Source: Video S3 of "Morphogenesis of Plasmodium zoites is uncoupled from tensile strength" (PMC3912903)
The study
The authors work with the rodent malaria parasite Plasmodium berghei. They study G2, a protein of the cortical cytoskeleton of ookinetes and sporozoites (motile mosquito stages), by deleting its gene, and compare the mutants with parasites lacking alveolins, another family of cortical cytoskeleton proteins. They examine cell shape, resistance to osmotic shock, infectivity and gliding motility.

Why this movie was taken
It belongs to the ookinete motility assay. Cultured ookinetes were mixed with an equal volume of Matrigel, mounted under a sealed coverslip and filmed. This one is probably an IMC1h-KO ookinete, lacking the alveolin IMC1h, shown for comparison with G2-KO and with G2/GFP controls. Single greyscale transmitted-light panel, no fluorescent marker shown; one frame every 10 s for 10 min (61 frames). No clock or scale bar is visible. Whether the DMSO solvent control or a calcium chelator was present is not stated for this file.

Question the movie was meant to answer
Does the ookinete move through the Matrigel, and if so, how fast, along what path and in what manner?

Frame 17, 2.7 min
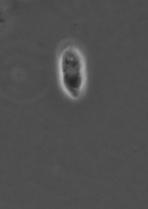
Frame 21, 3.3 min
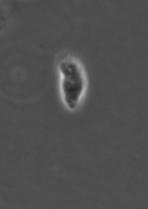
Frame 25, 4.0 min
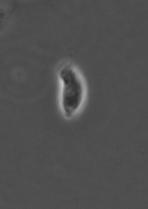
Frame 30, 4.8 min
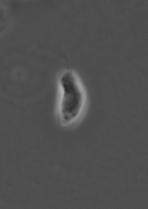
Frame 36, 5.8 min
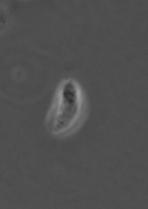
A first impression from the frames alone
Wake specks move almost only along the ookinete's past track, as if in a narrow fluid-filled tunnel or on a trail. Seen: at 2.2-3.0, 4.2-4.5 and 4.8-10.0 min, one or two small dark specks lie close to the line previously traced by the rear. Sideways scatter is only a few percent of a body length. Along the track they shift by up to about a body length. The steps can be large within 10-20 s (for example 9.3-9.8 min), and they go both forward and backward. Other faint specks far from the track do not line up this way. Inference: the parasite probably leaves a persistent low-resistance channel, or a thin trail of shed surface material on which particles slide. Intact Matrigel should restrain particles of this size more, and scatter narrower than the body would suit a partly collapsed tunnel or a thin strand. The earlier notes treated the specks as debris or shed material and did not use their one-dimensional motion. If real, such specks would be a free probe of whether ookinetes bore through matrix, and of how long the hole stays open. Two similar specks may swap identity, and compression weakens the tracking.

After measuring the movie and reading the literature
Particles in an ookinete's wake keep to its track
In one of three movies, a few tiny particles appear in gel a malaria ookinete has just crossed, and the one that could be followed long enough wanders along the cell's path more than sideways; why it does so is untested.

The tests that would decide the explanation could not be run: no beads, matrix label or z-stack exist. The one that could, repetition in the paper's other movies, failed in 2 of 2.

What remains is a small observation. A Plasmodium berghei ookinete, probably lacking the alveolin IMC1h, glides steadily through dilute Matrigel with one to three dark specks behind it. They are real: they persist, form lines in a kymograph while a neighbouring strip stays blank, and the field hardly drifts. They belong to swept ground: one detector gives 51 hits there, none ahead and 24 elsewhere; another, without static objects, gives 55, 1 and 12. These are repeated sightings of few particles.

One particle could be followed for 27 frames. Over 10 s its steps look isotropic. Over 40-80 s its spread along the path grows while its spread across stays level, with ratios of 6-7. Isotropic simulated walks rarely give this (p 0.003-0.02), though the plateau taken alone is borderline at 80 s (0.055-0.076). Its steps along the path are uncorrelated and do not follow the cell forward.

Several measurements go against a special tunnel. An off-track speck in the same movie is as fast at 10 s and, on four pairs at the frame edge, also looks elongated at 40 s. Two of nine mobile off-track tracks in the other movies are as elongated as the wake speck, though not tied to a path. Specks in frames 13-28 lie 4-5 px to one side of the halo-based path. In the probable control, the wake speck moves almost as far across as along and may have come from beside the path. Behind the two cells of the probable G2-KO movie no speck was seen. So neither a low-resistance bore nor restraint by intact gel is shown.

I favour debris or shed material in a strip of disturbed gel, at about even odds. A thin shed trail and chance alignment share most of the rest. The nearest paper I opened shows Toxoplasma leaving a helical trail of shed surface label in Matrigel, so material on an apicomplexan's path is known. Back-and-forth motion of a particle along an ookinete's path is what may be new, for one particle in one movie.

The source paper reports speed and meandering, and its motility figure plots speed alone; Figs 3-5 show other experiments. Fluorescent beads with labelled laminin, imaged in depth behind many ookinetes, would decide.

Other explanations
1. Shed thin trail or strand with particles attached or sliding (about 20%). For: Toxoplasma leaves a helical trail of shed surface label in Matrigel (PMC9839348); specks appear at the rear. Against: no strand visible; the apparent opposed motions at frames 57-61 do not suit one rigid strand, though identities may swap.

2. Ordinary debris in a heterogeneous gel, aligned by chance (about 20%). For: one tracked particle; 2 of 9 off-track tracks as elongated; no repeat. Against: swept-ground enrichment and alignment with the path.

3. Entrainment or gel recoil (about 8%). For: an early speck keeps pace with the rear, frames 13-19. Against: from frame 31 steps do not follow the cell (r=-0.12; -0.43 with the rear, i.e. opposite in sign); recoil is not excluded.

4. Compression, drift or phase-halo artefact (about 2%). Against: low drift, long persistence well away from the halo.

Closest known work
PMC9839348 (opened), nearest: Toxoplasma tachyzoites shed labelled SAG1 antibody as a helical trail in Matrigel (n=9, all moving parasites examined). Same: an apicomplexan leaves material on its path in Matrigel. Left as new: unlabelled particles behind an ookinete, one of them moving back and forth along the path; the passages read do not describe that.

PMC4286792 (opened by keyword): 3D ookinete motion; no trail, tunnel or wake passage returned.

PMC2742896 (opened): the ookinete assay in dilute Matrigel, helical path; no wake particles in the passages read.

PMC8033522 (opened): ookinetes and sporozoites with polyacrylamide gels; no track left in the gel in the passages read.

PMC9111948 (abstract only): Cryptosporidium GP900 shed in gliding trails.

PMC10980809 (abstract only): cell migration along gel microinterfaces; no parasites.

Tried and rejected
First detector without halo correction: 1,211 mostly edge hits, discarded. Isotropy at 10 s not rejected (p=0.25). Plain sd ratio dropped because off-track tracks are often as elongated; the own-axis 40-s ratio gave 2 of 9 off-track tracks at or above 5.7. That off-track set links steps up to 9 px, needs at least 12 points and is small; drift was not removed. The simulated walks use step sizes I chose to match the 10-s MSD. Positive coupling to cell motion not found. Swept-ground enrichment uninformative in sd2 (5.80 swept, 4.35 future, 3.13 never) and sd3 (2.78, 3.00, 2.03), where debris and halos dominate; wakes there were judged by eye. The sd2 tail path was set by hand. No scale bar, so all lengths are in pixels. Strain and drug for each file are inferred.

